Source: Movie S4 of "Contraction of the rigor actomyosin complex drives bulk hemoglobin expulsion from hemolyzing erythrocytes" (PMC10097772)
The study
The authors apply one electric pulse to isolated human red blood cells to make their membranes permeable and induce hemolysis, film single cells at high speed, and test which parts of the cell contribute to hemoglobin release.

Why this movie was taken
It shows electroporation with two added compounds. Top panel: 0.25 mM ATP in the medium. Bottom panel: 0.07 mM blebbistatin, a myosin inhibitor (per the methods, 1 h incubation, with 1% DMSO). There is no untreated panel. Cells are suspended in isotonic sorbitol between two electrodes 200 µm apart; the stated pulse is 3.5 kV/cm for 40 µs. Imaging appears to be phase contrast, with no fluorescent marker described. Each panel has its own green clock in ms: about -540 to 7160 (top) and -260 to 7440 (bottom), so the panels are offset by 280 ms; zero is presumably the pulse. Distinct frames are about 20 ms apart. The scale bar length is not given.

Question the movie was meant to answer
How do the shape, size, appearance and position of the cells behave over time after the pulse in each treatment?

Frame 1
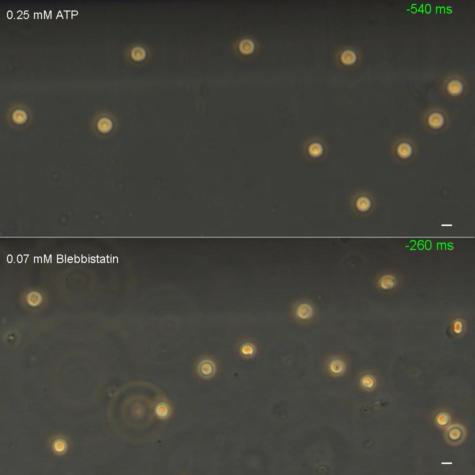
Isolated human red cells sit in isotonic sorbitol, each a bag of concentrated hemoglobin enclosed by a lipid bilayer. A spectrin-actin skeleton anchored beneath the bilayer gives the cell its elastic shape, and small amounts of non-muscle myosin II can pull on the actin. With no nucleus or organelles, the cell normally holds its volume through low cation permeability and ATP-driven pumps.

The pulse should put well over a volt across the membrane at the poles facing the electrodes, enough to open pores. Small solutes and water could then move, and hemoglobin could follow by diffusion, by osmotic swelling and rupture, or by being squeezed out. Blebbistatin tests whether myosin contraction contributes. Added ATP, which intact membranes largely exclude, might fuel the skeleton or myosin once pores let it in.

Before the pulse, the cells are intact: they stand out brightly because hemoglobin raises their refractive index. The ten ATP-treated cells are uniformly round, most with a central feature consistent with a dimple seen face-on. The twelve in-focus blebbistatin-treated cells vary more, some small and compact, others notched or elongated, and a dim body, probably a ghost, already lies against the elongated one. In other work, blebbistatin alone makes red cells lose biconcavity and elongate [PMC7274484], so a drug effect is plausible, but tilt, focus or DMSO could also explain this, and without an untreated panel these cannot be separated.

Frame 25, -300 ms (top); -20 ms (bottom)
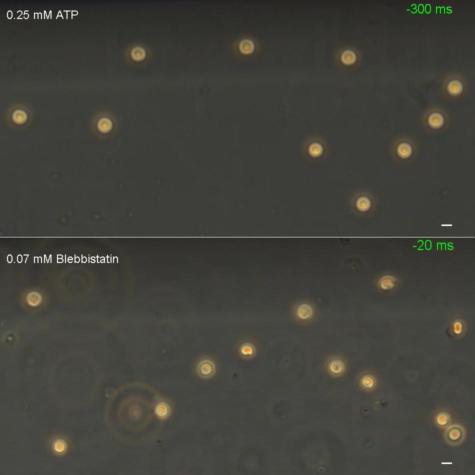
The red cells in both treatments are still at rest, holding their volume and hemoglobin before the pulse. Over 240 ms, none visibly swells, fades or shifts appreciably, so neither added ATP nor an hour in blebbistatin with DMSO causes leakage detectable on this timescale. Steady positions also suggest little flow in the chamber, which will help in judging any movement once the field is applied.

The ATP-treated cells keep their round outlines and central features. The blebbistatin-treated cells keep their mixed shapes. Within a few, such as the notched cell, the internal contrast shifts slightly, probably from small changes in tilt or focus rather than a contractile response. The variety therefore predates the pulse, and each cell is best compared with its own starting shape. The blebbistatin-treated cells are now 20 ms from their presumed pulse, while the ATP-treated cells have 300 ms left, so the responses should be compared by each panel's own clock.

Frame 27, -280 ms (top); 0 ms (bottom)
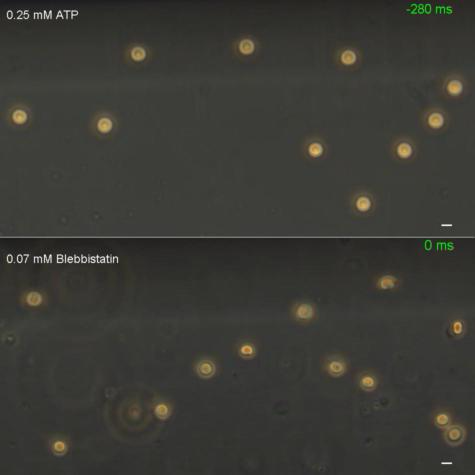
The blebbistatin-treated red cells have reached their presumed pulse, and their membranes have probably just been permeabilized, since pores form within microseconds, but neither the pores nor a certain mechanical response can be seen. Several round cells look flattened along one axis by up to about a fifth, with little or no widening across it, while the far-left cell and the elongated cell barely change. Electrical stress could deform cells along a common axis without any contraction by the cells themselves.

The light, however, fails within this same exposure: cells and medium dim together by about a fifth, which can distort the phase-contrast image or smear it. The flattening is therefore only weak evidence for a field effect, and the dimming is not hemoglobin loss. None has become a ghost or moved far.

The ATP-treated cells, still 280 ms before their pulse, remain unchanged.

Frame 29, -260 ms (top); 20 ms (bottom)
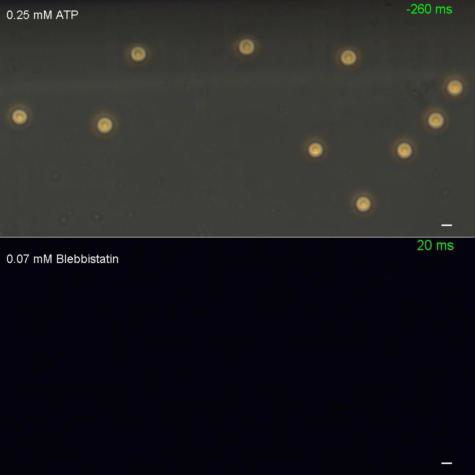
The blebbistatin-treated red cells cannot be followed at this moment. Their whole field, medium included, has gone black, which is a loss of light or camera signal and not hemolysis, since cells emptying of hemoglobin would leave the medium lit. The blackout falls right at the presumed pulse and may be linked to triggering it, with the uniform dimming at 0 ms as its start.

If the pulse has fired, its 40 µs are long over and the membranes are probably porated. Potassium and chloride would be leaking into the salt-poor sorbitol, while the much larger hemoglobin should escape more slowly. None of this is visible, so any early jolt or shape change may be missed.

The ATP-treated cells, still 260 ms before their pulse, keep their shape, brightness and position.

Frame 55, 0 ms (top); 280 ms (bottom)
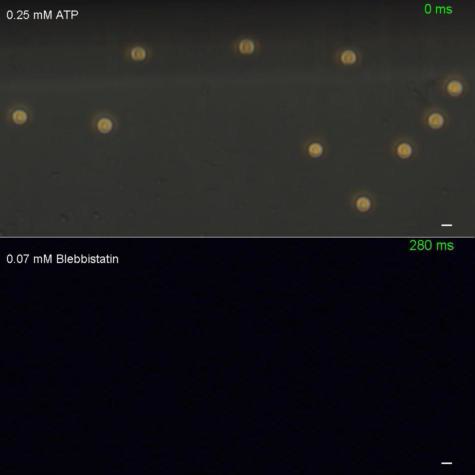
The ATP-treated red cells held their shape, contents and position right up to their presumed pulse, and at 0 ms most still do. Seven of the ten keep their outlines. Only the three in the shaded strip along the upper edge, probably beside an electrode, look different: their central feature becomes a band or split and their outline flattens by up to a fifth. A field acting on all the cells should not spare the other seven, so this is more likely an effect of failing light on the phase image near that edge than flattening of the dimple, although stronger stress close to an electrode cannot be excluded.

The cells and medium dim together, as in the blebbistatin panel at its own zero, so this marks the triggering rather than hemoglobin loss. Pores have probably just opened, giving external ATP a route in, but too recently for detectable swelling or leakage.

The blebbistatin-treated cells remain hidden through 280 ms, so their earliest response is unobserved.

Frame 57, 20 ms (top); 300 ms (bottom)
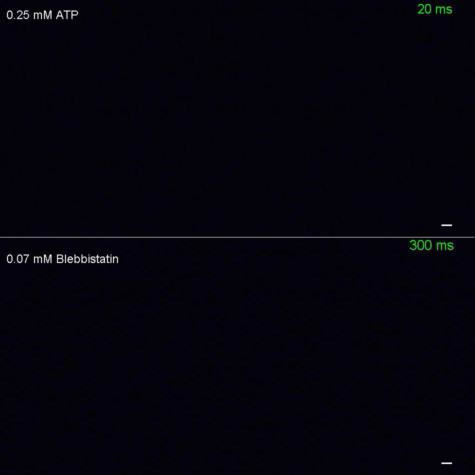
Neither population of red cells can be followed now: the ATP-treated cells and their medium go black at 20 ms, the same point on their own clock at which the blebbistatin-treated cells disappeared. Because the blackout repeats in both treatments, it is almost certainly tied to triggering the pulse, not to either compound or to hemoglobin loss. It also supports reading zero as the pulse, and the dimming at 0 ms as the blackout's onset.

Underneath, the membranes are probably porated. Potassium and chloride would leak out while sorbitol and external ATP enter, so the balance of these fluxes would decide whether cells first shrink or swell, with trapped hemoglobin favouring later swelling. The blebbistatin-treated cells, still hidden at 300 ms, have had longer for this, but no outcome is visible yet.

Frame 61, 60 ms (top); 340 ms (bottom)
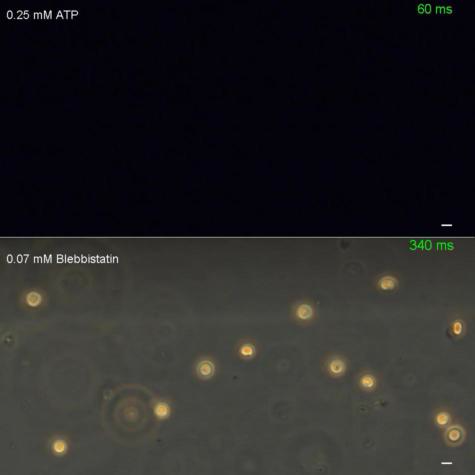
The blebbistatin-treated red cells come back into view 340 ms after the presumed pulse still holding their hemoglobin. All the in-focus cells remain bright against a medium that has regained its pre-pulse brightness, and none of them has become a pale ghost. If the pulse porated them, the openings have not let hemoglobin empty out within a third of a second. That fits pores that pass ions and small solutes readily but hemoglobin only slowly, with any osmotic swelling still to build. Only a small, early leak could go unnoticed.

The round cells that looked flattened at 0 ms have their earlier outlines back, and the elongated cell keeps its shape. The flattening was therefore either brief and elastic or an effect of the failing light, and not a lasting deformation. With no untreated panel, hemoglobin retention cannot be credited to myosin inhibition.

The ATP-treated cells are still hidden at 60 ms, so no comparison is possible yet.

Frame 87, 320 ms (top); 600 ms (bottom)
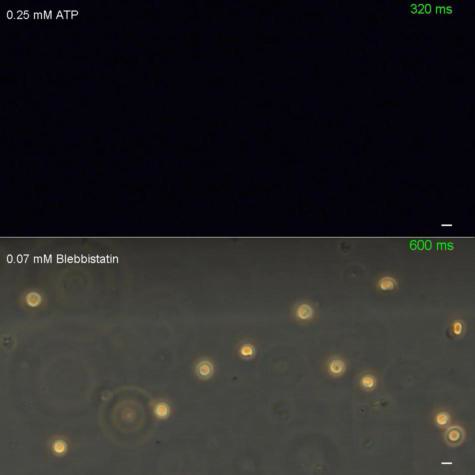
The blebbistatin-treated red cells stay in a quiet phase from 340 to 600 ms after the presumed pulse, with no visible swelling, shrinkage or loss of hemoglobin. The medium's brightness is now steady, so comparison within this interval is fairer than across the blackout: each cell keeps its contrast, outline and internal pattern, including the elongated cell and the notched one. Positions also hold, apart from a slight drift of the out-of-focus cell, which lies at another depth.

If the membranes are porated, ion and sorbitol exchange is probably under way, but its net effect on volume is still too small to see. Hemoglobin may be leaking slowly below detection. The plateau gives no sign of an abrupt rupture or squeezing-out, although without untreated cells it cannot show whether blocking myosin matters.

The ATP-treated cells remain hidden at 320 ms, so their early response is unobserved too.

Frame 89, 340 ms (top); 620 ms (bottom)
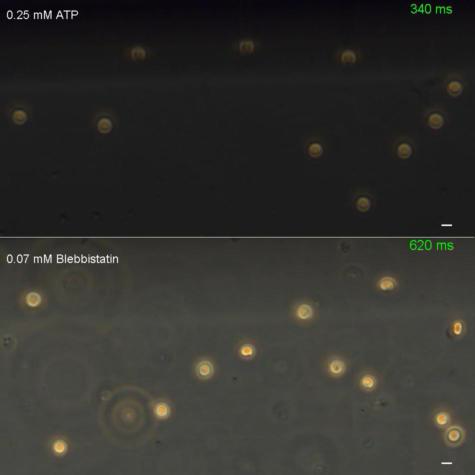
The ATP-treated red cells come back into view 340 ms after the presumed pulse as intact, hemoglobin-containing cells. All ten still stand out from the medium, and none looks like an empty ghost. Their dimness is shared by the medium, which is at about half its earlier brightness, so the light is still recovering, and moderate hemoglobin loss cannot be ruled out. Most outlines are round, with no obvious rupture. The cells with a broken lower rim are the same three in the shaded strip that looked altered in the half-failed light at 0 ms, so the break probably comes from uneven light and not from membrane damage.

If the membranes are porated, ions, sorbitol and ATP should be crossing faster than hemoglobin, which would explain cells that are permeable yet still full. External ATP has therefore not caused immediate emptying, just as blebbistatin did not at the same 340 ms, though neither result isolates a role for myosin.

The blebbistatin-treated cells remain on their plateau at 620 ms, with no clear change in size, shape or position.

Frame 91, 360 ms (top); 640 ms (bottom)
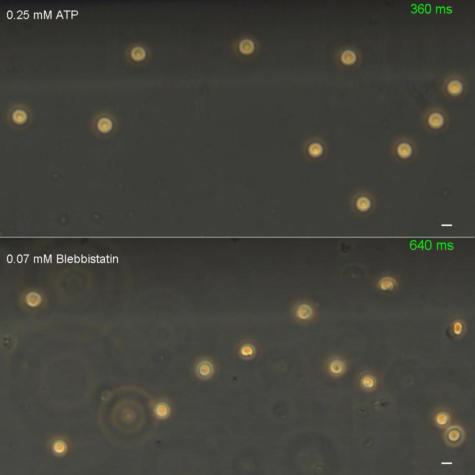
The ATP-treated red cells are still closed, hemoglobin-filled bodies 360 ms after the presumed pulse. With the light restored, all ten stand out as strongly as before the pulse, with complete round rims, a central feature consistent with a remaining dimple, and unchanged positions. Their brightening over 20 ms is shared by the medium, so it is not a gain or movement of hemoglobin. The three cells along the upper edge now have whole rims, confirming that their membranes were not lastingly damaged.

If the membranes are porated, the openings are probably still too small or too few for hemoglobin to empty quickly, while ions, sorbitol and perhaps ATP cross. A remaining dimple would mean swelling has not yet rounded the cells into spheres, though slight swelling or leakage could be missed.

The blebbistatin-treated cells show no clear change in shape, size or position at 640 ms. Both populations are thus in a quiet phase before any visible hemolysis.

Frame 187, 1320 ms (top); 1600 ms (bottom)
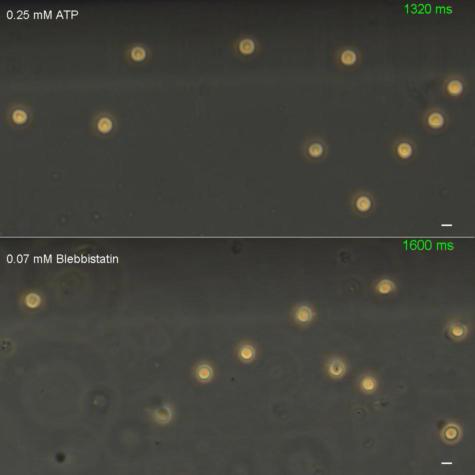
Blebbistatin-treated red cells have begun to swell and hemolyze, one at a time. After about a second without change, the elongated cell rounds up between about 1100 and 1500 ms, while staying smaller than a face-on disc, and the cleft of the central cell fills in by about 1200 ms. That is what swelling would do; simple turning fits less well.

The first hemoglobin losses come at the same time. The smaller of the right-hand pair and the lower-left cell start to fade at about 1100 and 1150 ms and are dark by about 1250 and 1420 ms; the out-of-focus cell also fades. The cell near it is emptying at 1600 ms, with a dim plume on one side. The lower-left cell is pushed more than half its width within about 300 ms, suggesting that hemoglobin leaves fast through a localized opening and thrusts the cell the other way. The dark remnants have probably lost most, but not necessarily all, of their hemoglobin. These first losses include compact cells without obvious dimples, which probably had the least spare membrane. Blocking myosin therefore does not prevent lysis here, if the drug worked.

In ATP, the lower-middle cell has started to fade in place by about 1200-1300 ms; the other nine remain full and unchanged in outline at 1320 ms. Without an untreated panel, the difference cannot be assigned to either compound.

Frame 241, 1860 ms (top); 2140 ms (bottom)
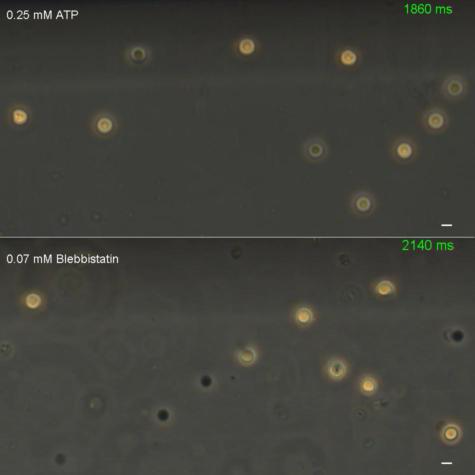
Red cells in both treatments are now hemolyzing one at a time, but in different ways. Four of the ten ATP-treated cells fade to pale rings, a fifth is dimming and a sixth is just starting. The lower-middle cell has been fading for over half a second; all stay in place and keep a round outline, which suits hemoglobin diffusing through lasting openings. The far-left ATP-treated cell is still full, but since about 1500 ms its dimple has given way to a lopsided, brighter shape, a change that precedes any loss and may reflect uneven swelling.

The blebbistatin-treated cells go faster and lopsidedly. The lower-middle cell is full at 1780 ms, ragged on one side at 1860 ms and a compact dark body by 2060 ms, displaced by about half a cell width; the elongated cell empties the same way from about 1600 to 1920 ms. The central cell has just begun, with a dim patch outside the side it moves away from. A localized opening with outflow pushing the cell back explains this; in another movie of the study, a red cell likewise moves away from a visible plume. The shared direction suggests the openings lie at the same field-facing pole.

The dark bodies probably still hold some hemoglobin, since the earliest has itself paled. Six blebbistatin-treated cells remain bright. One-sided emptying despite the inhibitor argues against a need for myosin, but without untreated cells, neither style can be credited to a compound.

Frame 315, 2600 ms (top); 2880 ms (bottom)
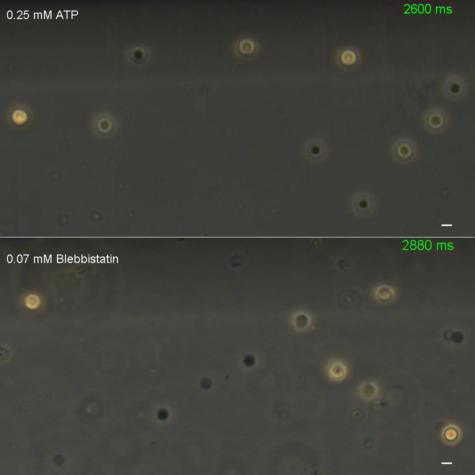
Hemoglobin loss is spreading cell by cell in both treatments. The ATP-treated cells empty in place over roughly 0.6 s to more than a second: the four pale rings have darkened at their centres, four more cells are paling, the upper-right cell is just starting to dim, and only the far-left cell is fully bright, its lopsided shape now rounding again. Because these cells darken without moving, and older dark blebbistatin-treated cells fade further, darkness is probably an intermediate refractive index as hemoglobin thins, not compaction.

In blebbistatin, the central cell dims and turns dark within about 300 ms, while its upper neighbour is much slower, still a ring with a darkening centre. The smaller cell of the lower pair stays bright until about 2500 ms, then blurs and pales by 2760 ms; the notched cell has just begun. The emptying cells shift mostly the same way, while three bright cells barely move, which argues against bulk flow. Outflow through openings on the same field-facing side probably pushes them, with swelling rather than myosin driving it. Without an untreated panel, the contrast between treatments remains unassigned.

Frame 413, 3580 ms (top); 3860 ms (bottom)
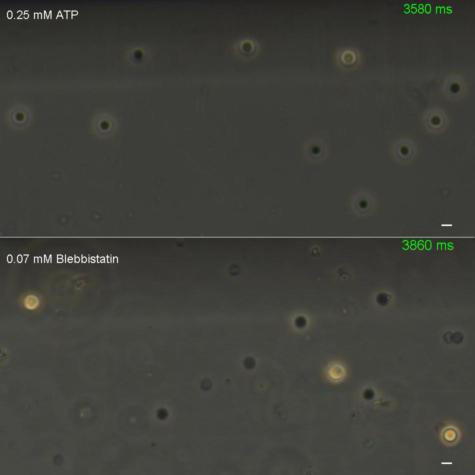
Hemoglobin loss is nearing completion in most red cells, and each cell seems to pass through the same series: bright, then a pale ring, then dark-centred. In ATP, the far-left cell runs through it in place, still bright at 2760 ms, a ring by about 3260 ms and dark by 3580 ms. The upper-right cell has only reached a ring, and the other eight are now dark-centred. This slow, stationary fading suits diffusion through lasting openings, probably differing between cells in size or number.

In blebbistatin, the notched cell and the smaller cell of the lower pair turn dark by about 3220-3380 ms, and the slow ring also darkens. Older dark cells turn grey, consistent with contents continuing to thin. Three cells stay bright, so poration or swelling is probably uneven. The one near the middle is not static: the dark slit at its centre closes by about 3800 ms, as a dimple would when a cell swells.

The notched cell shifts about half its width as it empties, at first roughly three times faster than it was drifting before. Faint bodies drift too, so slow flow adds to the movement, but the burst of speed during leakage fits outflow.

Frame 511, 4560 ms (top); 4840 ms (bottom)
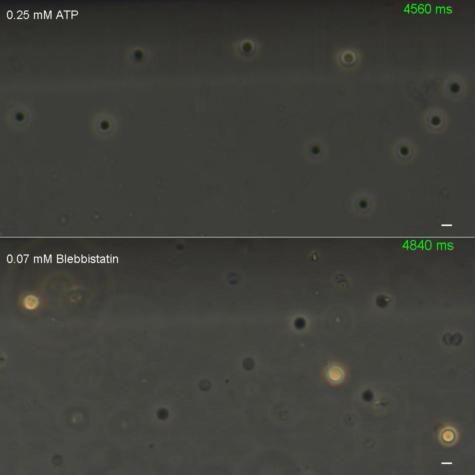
Hemolysis has slowed to a tail: over this second no new red cell starts to empty, and those already leaking lose what remains. In ATP, the upper-right cell is the slowest, dimming but still a pale ring a second later, while the far-left cell's halo fades around its dark centre. The other eight barely change. This gradual decline fits diffusion slowing as the hemoglobin gradient runs down, with pore number or size probably setting each cell's pace.

In blebbistatin, some dark cells grey slightly, but the same three remain bright. The far-left and lower-right ones keep steady outlines and may have been porated less, or resealed before a hemoglobin-sized hole opened; the frames cannot distinguish these. The one near the middle, now without its central slit, grows rounder and brighter, which suggests it is still swelling.

Bright and emptied blebbistatin-treated cells now mostly creep by no more than about a fifth of a cell width in this second, probably in slow flow. That is far slower than the half-width shifts within about 0.3 s seen while several cells emptied, so drift alone does not explain those. The ATP-treated cells stay fixed, perhaps resting on the glass.

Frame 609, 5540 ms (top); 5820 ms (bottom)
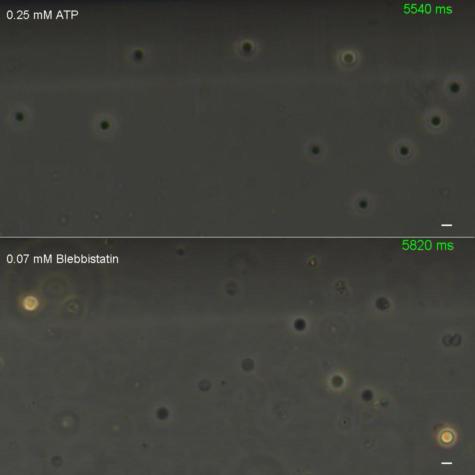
Hemolysis is not over: one of the three blebbistatin-treated red cells that had stayed full, the one near the middle, now empties about five seconds after the presumed pulse. It is bright until about 5000 ms, dims slightly by 5180 ms, becomes a pale ring by 5340 ms and has a dark centre by 5820 ms. It had already lost its central slit and become rounder before leaking, so a long delay followed by loss within about a second suits slow osmotic swelling through few or small pores until a hemoglobin-sized opening forms.

The cell shifts by roughly a third to half its width, mostly after fading begins and several times faster than before, while its nearest dark neighbour stays put. Outflow through an opening on one side again explains this best, although slow flow, which carries some faint bodies the same way, could contribute.

The other two bright cells remain full. In ATP, the slow upper-right cell's centre darkens further inside its ring, and the other nine barely change.

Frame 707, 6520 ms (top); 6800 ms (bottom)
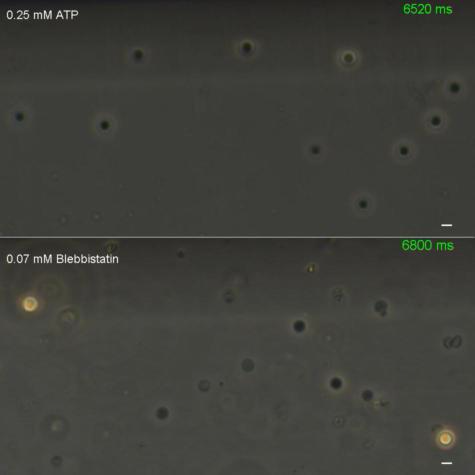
Hemolysis is finishing in the blebbistatin-treated red cell that began leaking about five seconds after the pulse: its halo fades and its centre darkens to match its older dark neighbours by about 6300-6460 ms, then levels off. Once started, this late cell follows much the same course as the early ones, though more slowly than the fastest, so cells probably differ in how long an opening large enough for hemoglobin takes to form and in how wide it becomes. The two remaining bright cells, far left and lower right, still show no loss at 6800 ms.

In ATP, the upper-right cell's centre darkens slightly but its ring persists, while the other nine barely change and stay fixed.

In blebbistatin, faint bodies, some out of focus, drift by up to a cell width while several dark cells hardly move. A stage shift would carry all equally, so flow is likelier, with the stationary cells probably on the glass. A small body now protrudes from the notched cell; an overlapping particle is likelier than a bleb.

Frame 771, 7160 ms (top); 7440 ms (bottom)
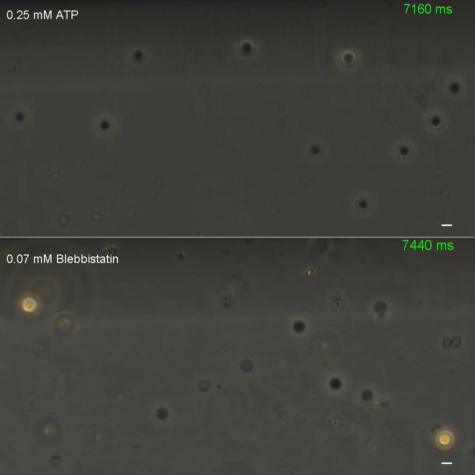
Hemolysis has essentially run its course: no further red cell starts to empty before the movie ends. All ten ATP-treated cells have faded and remain in place, though the slow upper-right cell keeps its pale ring, probably with hemoglobin still leaving through fewer or smaller openings. In blebbistatin, the late-leaking cell has levelled off as a dark body, and some older, paler cells are perhaps thinning slightly further. The two bright cells, far left and lower right, remain full more than seven seconds after the presumed pulse, so they were probably less porated or resealed early.

Faint bodies drift together by up to half a cell width while the dark cells barely move, which again suggests flow past cells resting on the glass. The body beside the notched cell shifts the same way and fades, supporting a passing particle.

Most blebbistatin-treated cells emptied, so hemoglobin release probably does not require myosin if the inhibitor worked. Without untreated cells, whether either compound changed its speed remains open.

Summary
Human red cells keep concentrated hemoglobin behind a membrane supported by a spectrin-actin skeleton. The pulse at 0 ms probably opened pores that pass ions and small solutes first. Trapped hemoglobin would then draw in water until wider openings release it: in blebbistatin, elongated, clefted and dimpled cells round up before they leak. Cells in both panels look intact before zero; a blackout then hides them from 20 ms until 340 ms. They reappear full and stay so until about 1100 ms in blebbistatin and 1200 ms in ATP. Each cell goes from bright to a pale ring to a dark centre, as expected when hemoglobin leaves and refractive index falls. ATP-treated cells fade in place, most over 0.5-1.6 s; nine of ten are dark-centred by 3580 ms, and the tenth still has a ring at 7160 ms. Many blebbistatin-treated cells empty in 0.2-0.3 s, some with a visible plume on one side, and are pushed the other way. Nine of twelve in-focus cells have emptied by 3860 ms, one empties at about 5000-5960 ms, and two remain full at 7440 ms.

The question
Partly answered. The frames at 360/640, 3580/3860 and 7160/7440 ms show the appearance clearly: cells stay full, then lose hemoglobin one by one. ATP-treated cells stay round and in place. Blebbistatin-treated cells start more varied, empty over a wider range of times, and several shift by up to a cell width or more, part in a burst during emptying and part by slow drift. Rounding before leakage is visible in several cells, but true volume is poorly resolved, because phase contrast and halos blur the outline, and the first 340 ms are hidden. Release despite blebbistatin suggests myosin contraction is not required, if the drug worked. There is no untreated panel. In a companion movie labelled 3.5 kV/cm, with no compound named, most cells lose their dimples within about 0.3 s and fade within about 1.5 s while moving, so neither compound is needed for hemolysis or movement; matched controls would be needed to judge effects of either compound, or of DMSO, on timing or style.

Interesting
First, emptying blebbistatin-treated cells shift by about half a width, mostly in one direction, several times faster than the background drift and away from a plume where one is seen. Outflow through an opening at one field-facing pole probably pushes them; another movie of the study shows a cell moving away from its plume. Moderate to high confidence for outflow, low for why ATP-treated cells stay put: slower release or sticking to the glass would both do it. Reverse the field and track cells alongside inert beads.

Second, loss starts at very different times, from about 1100 to 5000 ms, and two cells never empty. Spare membrane, cell age or pore number could set the delay; compact cells were among the first to go, and a dimpled cell that rounded slowly went last. The spread is certain, its cause is not. Measure each cell's volume and surface area beforehand, then vary pulse strength and add osmotic protectants such as dextran.

Third, several blebbistatin-treated remnants grey until nearly invisible, whereas most ATP-treated ones stay dark for over three seconds. Larger openings might let out more residual hemoglobin, in keeping with their faster emptying; focus or remnant thickness might matter instead. Low to moderate confidence. Measure hemoglobin absorption in each cell, with untreated and DMSO-only controls.

